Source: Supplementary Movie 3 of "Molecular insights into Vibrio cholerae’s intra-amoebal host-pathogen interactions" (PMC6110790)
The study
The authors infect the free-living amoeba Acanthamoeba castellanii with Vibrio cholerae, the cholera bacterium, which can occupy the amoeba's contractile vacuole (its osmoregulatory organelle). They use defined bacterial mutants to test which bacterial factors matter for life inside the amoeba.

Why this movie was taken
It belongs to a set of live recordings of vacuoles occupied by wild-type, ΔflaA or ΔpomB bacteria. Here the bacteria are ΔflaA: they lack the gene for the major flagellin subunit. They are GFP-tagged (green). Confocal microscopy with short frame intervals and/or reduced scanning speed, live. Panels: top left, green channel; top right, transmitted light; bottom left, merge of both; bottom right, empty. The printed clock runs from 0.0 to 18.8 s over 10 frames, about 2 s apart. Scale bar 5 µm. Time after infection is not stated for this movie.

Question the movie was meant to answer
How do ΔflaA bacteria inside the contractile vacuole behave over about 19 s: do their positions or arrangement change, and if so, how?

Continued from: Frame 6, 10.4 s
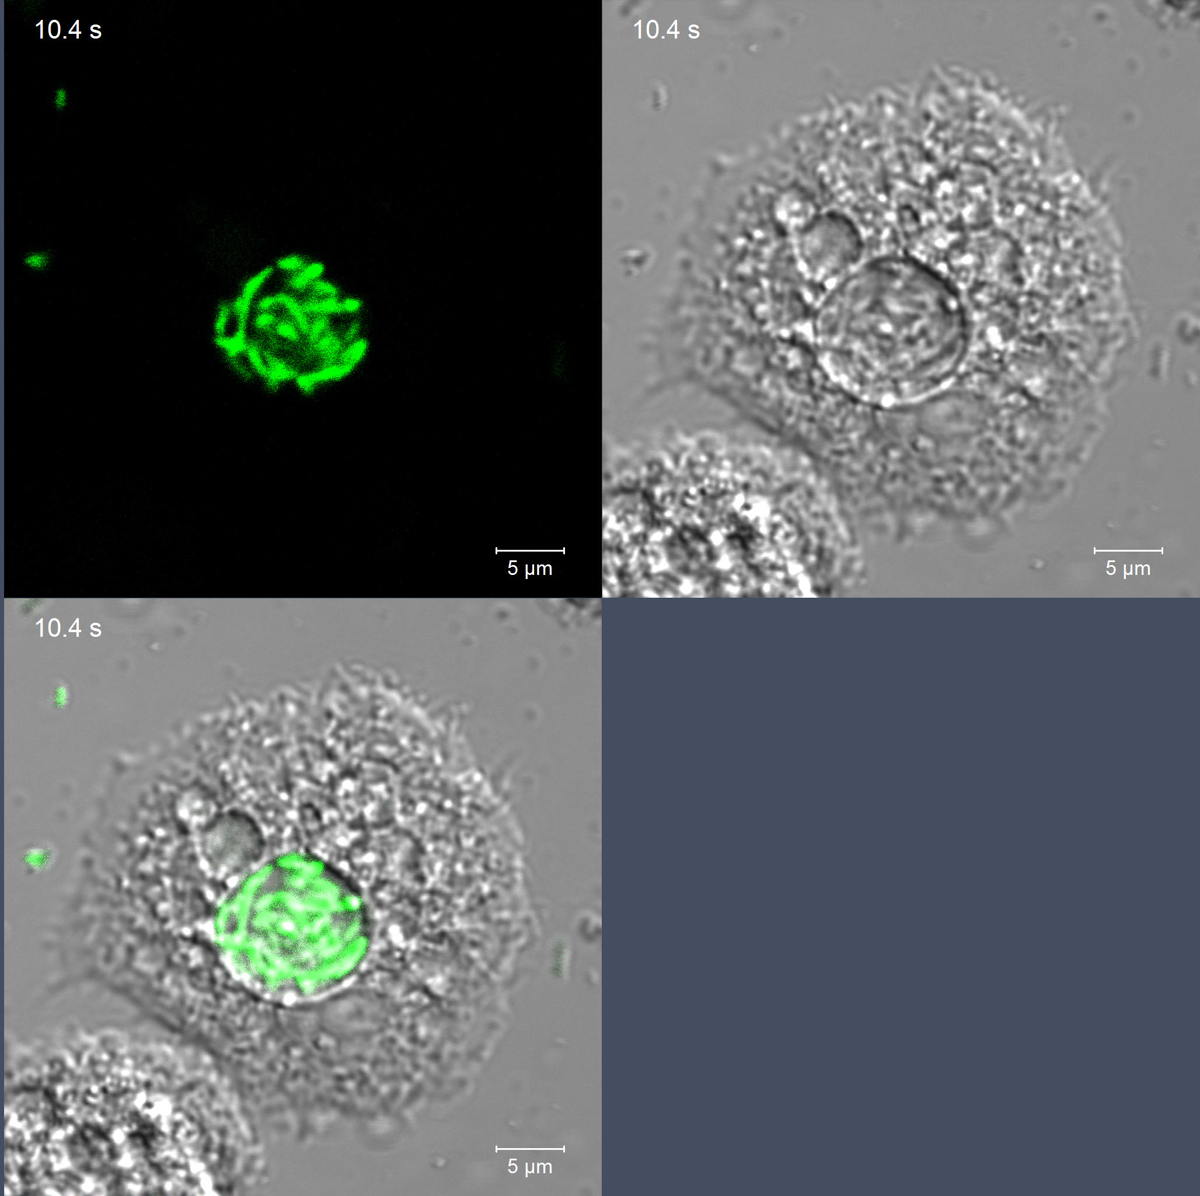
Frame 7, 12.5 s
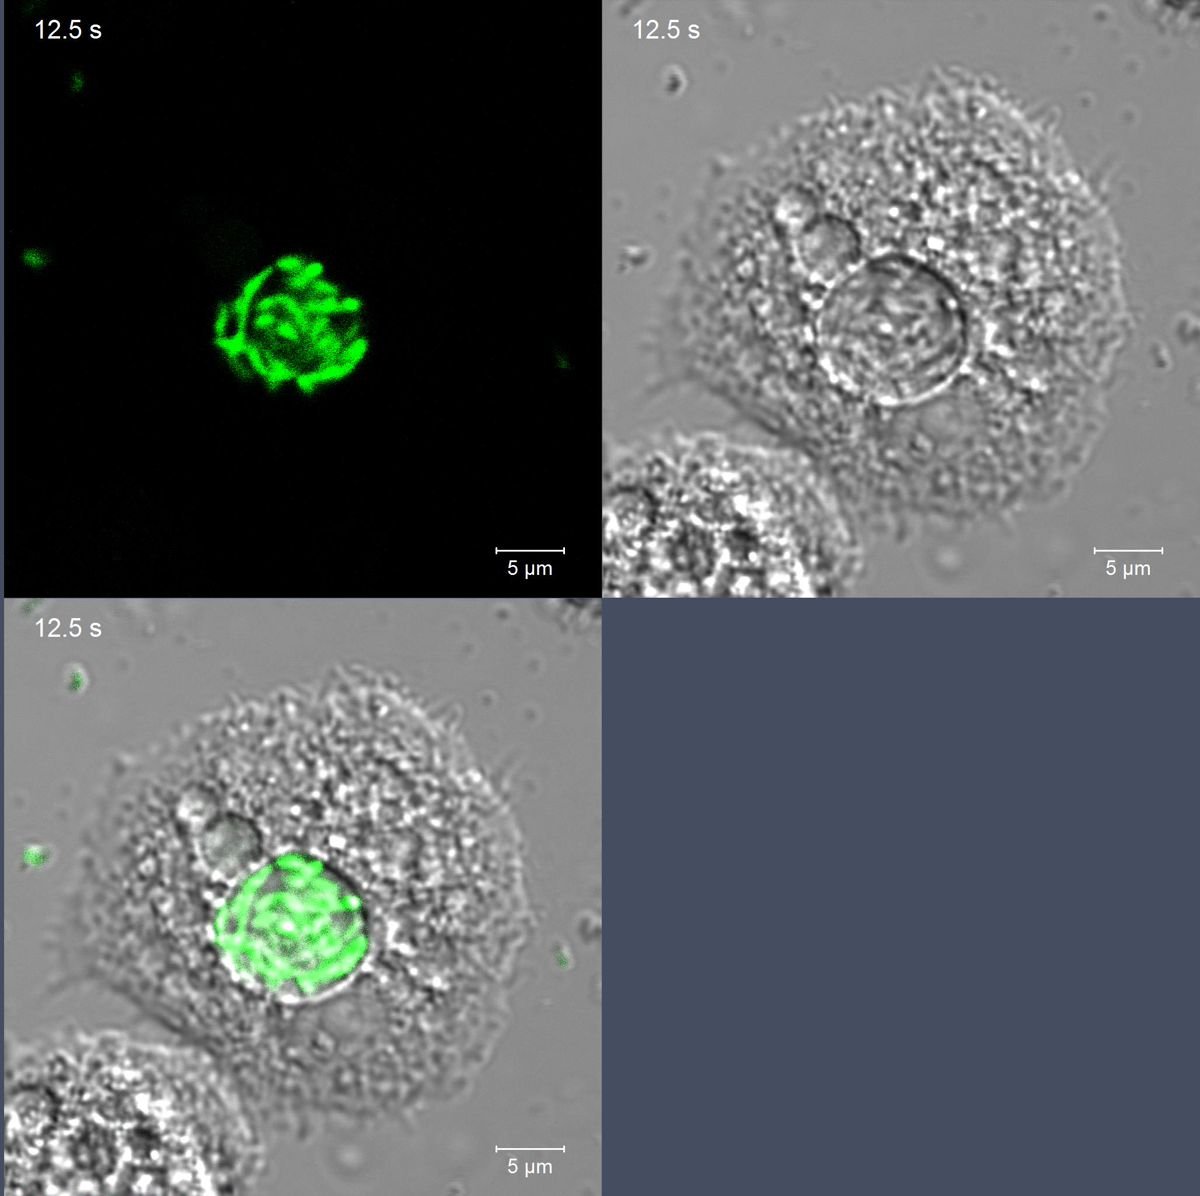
The ΔflaA bacteria stay locked in place for a sixth interval, now over 12 s. The margin rods, the loop-like group and the interior rods keep their positions and angles. Transmitted light agrees: the fine texture inside the vacuole, including a bright spot near its centre and another at its edge, is almost unchanged, so the stillness is not peculiar to the GFP signal.

Outside the host, what is probably the same rod has moved about 1.5 µm and now looks short and dim, as if tilting or leaving focus, while its neighbour has barely shifted. A third bacterium, on the amoeba's opposite side, has changed from an elongated blur to a compact spot, probably by tilting through the focal plane.

The amoeba is still moving its organelles: the dark-rimmed vesicle and compartment cluster are no longer distinct, and bright granules occupy that region. The vacuole neither shrinks nor empties, and this traffic still does not disturb its bacteria.

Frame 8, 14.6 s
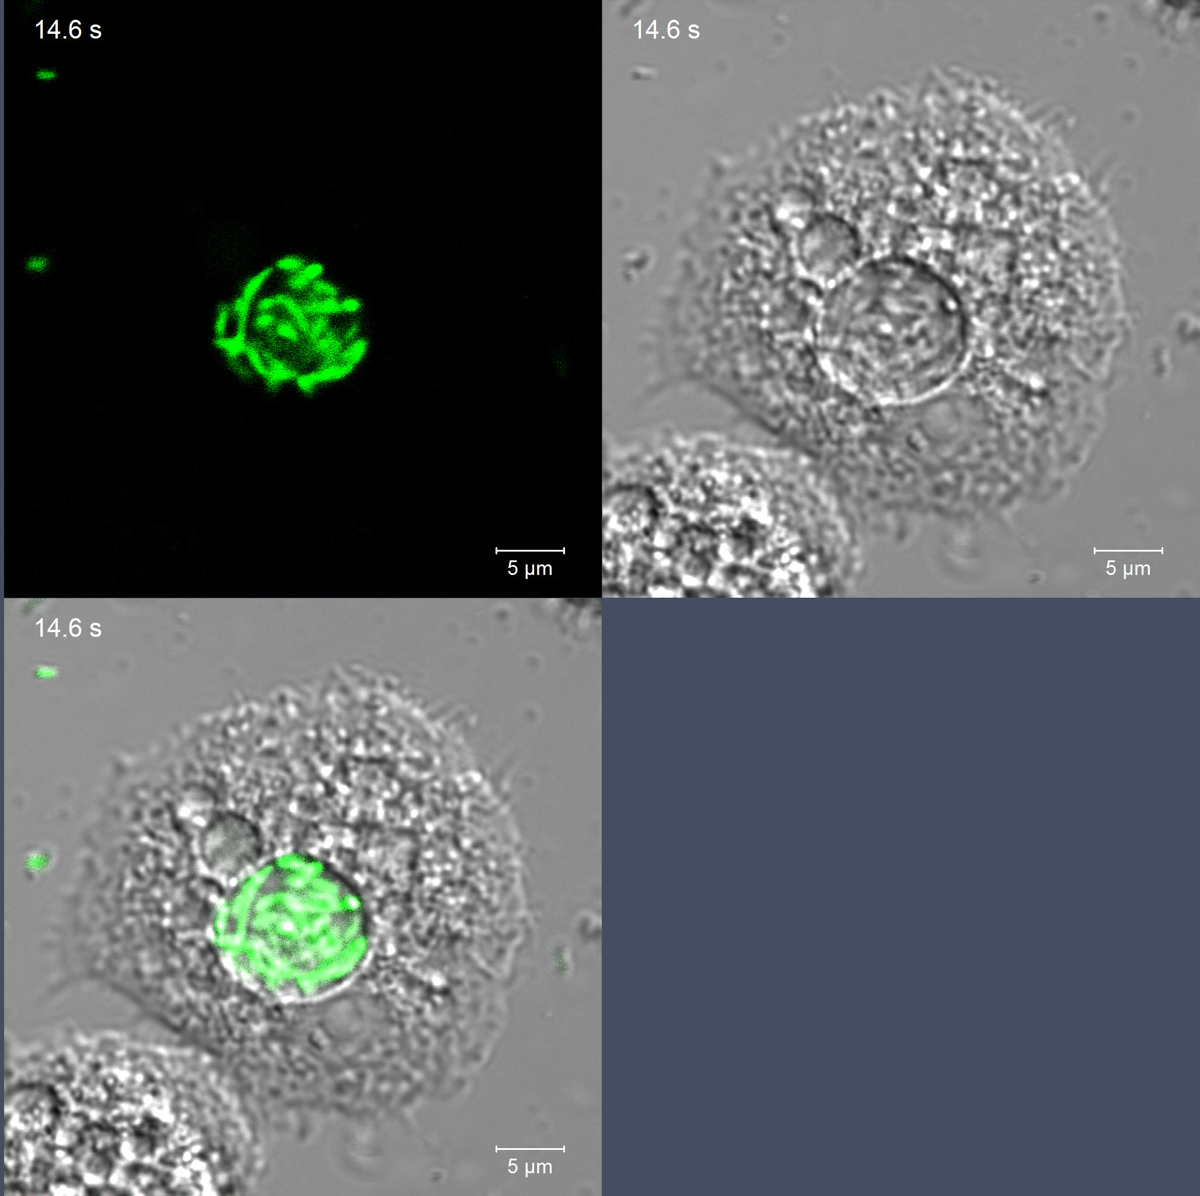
The ΔflaA bacteria in the vacuole keep their arrangement through a seventh interval, now for more than 14 s. Margin rods, the loop-like group and resolvable interior rods hold their places and angles, and the bright spots in the transmitted-light texture stay put, including the one at the vacuole's edge. Small differences in interior brightness do not amount to a rod changing places.

Outside, what is probably the same mobile rod has moved just over 2 µm and now lies nearly horizontal and sharp, so it has tumbled back into the focal plane. Its neighbour has shifted about 0.5 µm but has only rocked about one spot since the start; free diffusion would have carried it several micrometres by now, so it is probably tethered, perhaps to the debris-like particle it sits on. The third bacterium has dimmed out of focus again.

Granules have reshuffled in the host and also in the adjacent amoeba, so active cytoplasmic traffic is not peculiar to the visibly occupied cell. Some of the bright granules beside the vacuole have dispersed or left focus, yet the vacuole and its smaller neighbour keep their size and remain separate.

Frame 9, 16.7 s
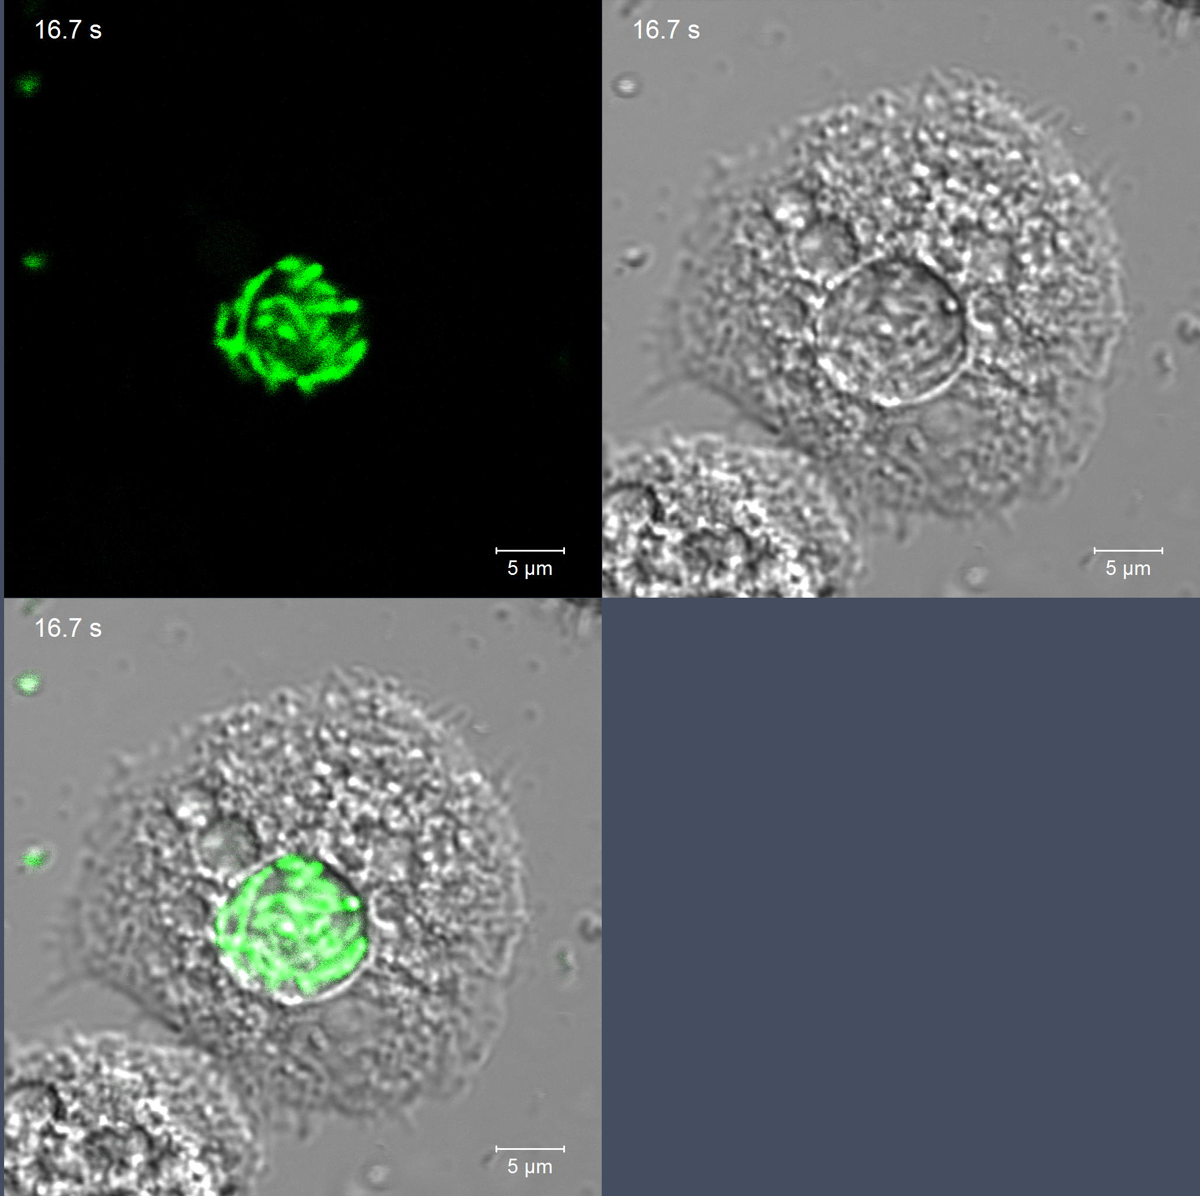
The ΔflaA bacteria in the vacuole stay locked in place relative to one another through an eighth interval, now for nearly 17 s. Margin rods, the loop-like group and resolvable interior rods keep their places and angles. The only creep since the start is up to about 0.1 µm, a fraction of a rod's width, and most of the rods and the bright spots in the vacuole's transmitted-light texture share it. Contents that shift slightly as one block, together with their vacuole, are being nudged by the host or by stage drift rather than circulating.

Outside, what is probably the same mobile rod has moved about 1.5 µm and changed from a horizontal rod to a compact, rounded profile, probably by tipping end-on, as passive tumbling would allow. Its neighbour has shifted only 0.3 to 0.4 µm and still rocks about one spot, so it is probably tethered.

The amoeba has again rearranged its granules, and a curved-edged compartment without visible GFP now lies against the vacuole near its bright edge spot, carried there or brought into focus. The smaller neighbouring vacuole has lost some of its dark rim but not its size or separate outline, so this is probably a focus change rather than fusion or emptying.

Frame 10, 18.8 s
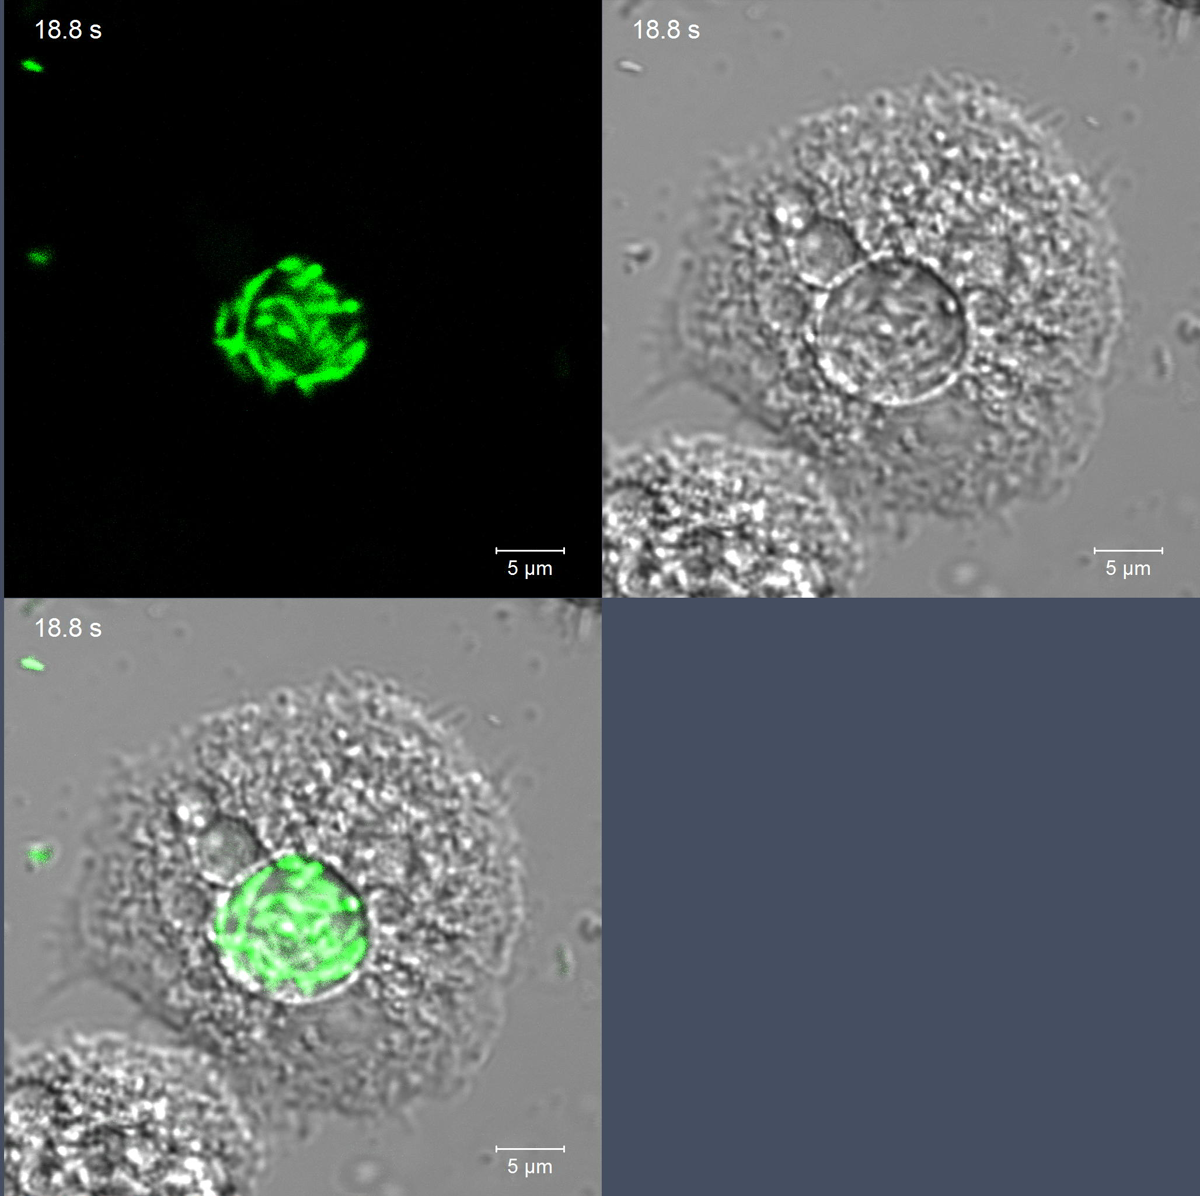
The ΔflaA bacteria end the recording in essentially the arrangement they began with. Over this ninth interval the margin rods, the loop-like group and the resolvable interior rods again hold their places and angles, as do the bright spots in the vacuole's transmitted-light texture. From first frame to last, no group of rods has shifted more than about 0.15 µm, largely in step with the vacuole. Outside, what is probably the same mobile rod has moved about 1.4 µm and turned from its compact profile back to a sharp rod, supporting the idea that it had tipped end-on; its neighbour has shifted about 0.5 µm, still close to where it began.

The smaller vacuole's dark rim is clear again at about the same size, which supports a focus change. Another rounded, GFP-free compartment is now clearer beside it, while granules keep reshuffling around the occupied vacuole, which has neither emptied nor fused.

Over about 19 s, then, the vacuolar bacteria show no visible rearrangement. Lacking a flagellum explains the absence of swimming; the missing passive motion probably reflects packing, adhesion or a viscous lumen, which this movie cannot separate. Small, rapid movements between frames could also be missed.

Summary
The Acanthamoeba castellanii trophozoite holds GFP-tagged ΔflaA Vibrio cholerae in a vacuole about 11 µm across, identified by the study as the contractile vacuole. Without FlaA, V. cholerae is known to be non-flagellated and non-motile (PMC12607845). From 0.0 to 18.8 s, the rods along the membrane, the loop-like group at one edge and the resolvable interior rods keep their places and angles; the largest shift is about 0.15 µm and is mostly shared with the vacuole.

Two moving neighbours make this stillness informative. Outside the host, what is probably one rod takes steps of about 0.8 to 2.3 µm every 2 s and turns repeatedly, as passive Brownian motion would allow, while another only rocks about one spot and is probably tethered. Inside the amoeba, granules and compartments reshuffle in every interval, probably by streaming and cytoskeletal transport, including a streak beside the vacuole at 4.2 s that is later gone. This traffic does not visibly stir the vacuole's contents. The vacuole neither empties nor fuses with its smaller neighbour, but 19 s may be shorter than one pumping cycle.

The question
The ΔflaA bacteria show no visible change in position or arrangement relative to one another over about 19 s. The movie answers this clearly for one vacuole, in one focal plane, at about 2 s sampling. Faster back-and-forth movements, or rearrangements above or below the plane, could be missed. The study's companion recordings, with the same frame timing, look different. Wild-type bacteria (Supplementary Movie 2) change pattern throughout much of their vacuole between frames. ΔpomB bacteria (Supplementary Movie 4) are mostly still, but one group rearranges beside a gap. Motility therefore probably drives the wild-type churning, while bacteria expected not to swim can still shift where they are loose. The ΔflaA stillness thus probably needs restraint as well as lost propulsion, but with one vacuole per strain, differences in packing could explain the contrast, and packing, adhesion and a viscous lumen are not separated.

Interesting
1. The vacuolar ΔflaA rods lack even passive tumbling. Non-flagellated V. cholerae mutants are reported to switch on Vibrio polysaccharide, and adding a motor mutation reduces it (PMC6504787). Extra matrix could therefore glue ΔflaA cells but not ΔpomB cells. I am confident of the stillness, but this cause is a guess. A ΔflaA mutant unable to make the polysaccharide, matrix staining, and FRAP of a luminal dye would test it.

2. The smaller neighbouring vacuole, and more weakly the vesicle attached to it, carries a faint, steady, diffuse signal in the GFP channel that fills its outline; the nearby cytoplasm has almost none. Out-of-focus light is therefore less likely than GFP from digested bacteria or autofluorescent contents. My confidence is moderate that the signal is real, and low about its source. Uninfected amoebae and untagged bacteria would distinguish these.

3. Long, curved profiles follow the vacuole margin. They could be rods end to end, or elongated cells that failed to divide, perhaps under stress in the vacuole. I am sure of the profiles, but not of cell length. A bacterial membrane stain with super-resolution imaging would reveal septa and boundaries.

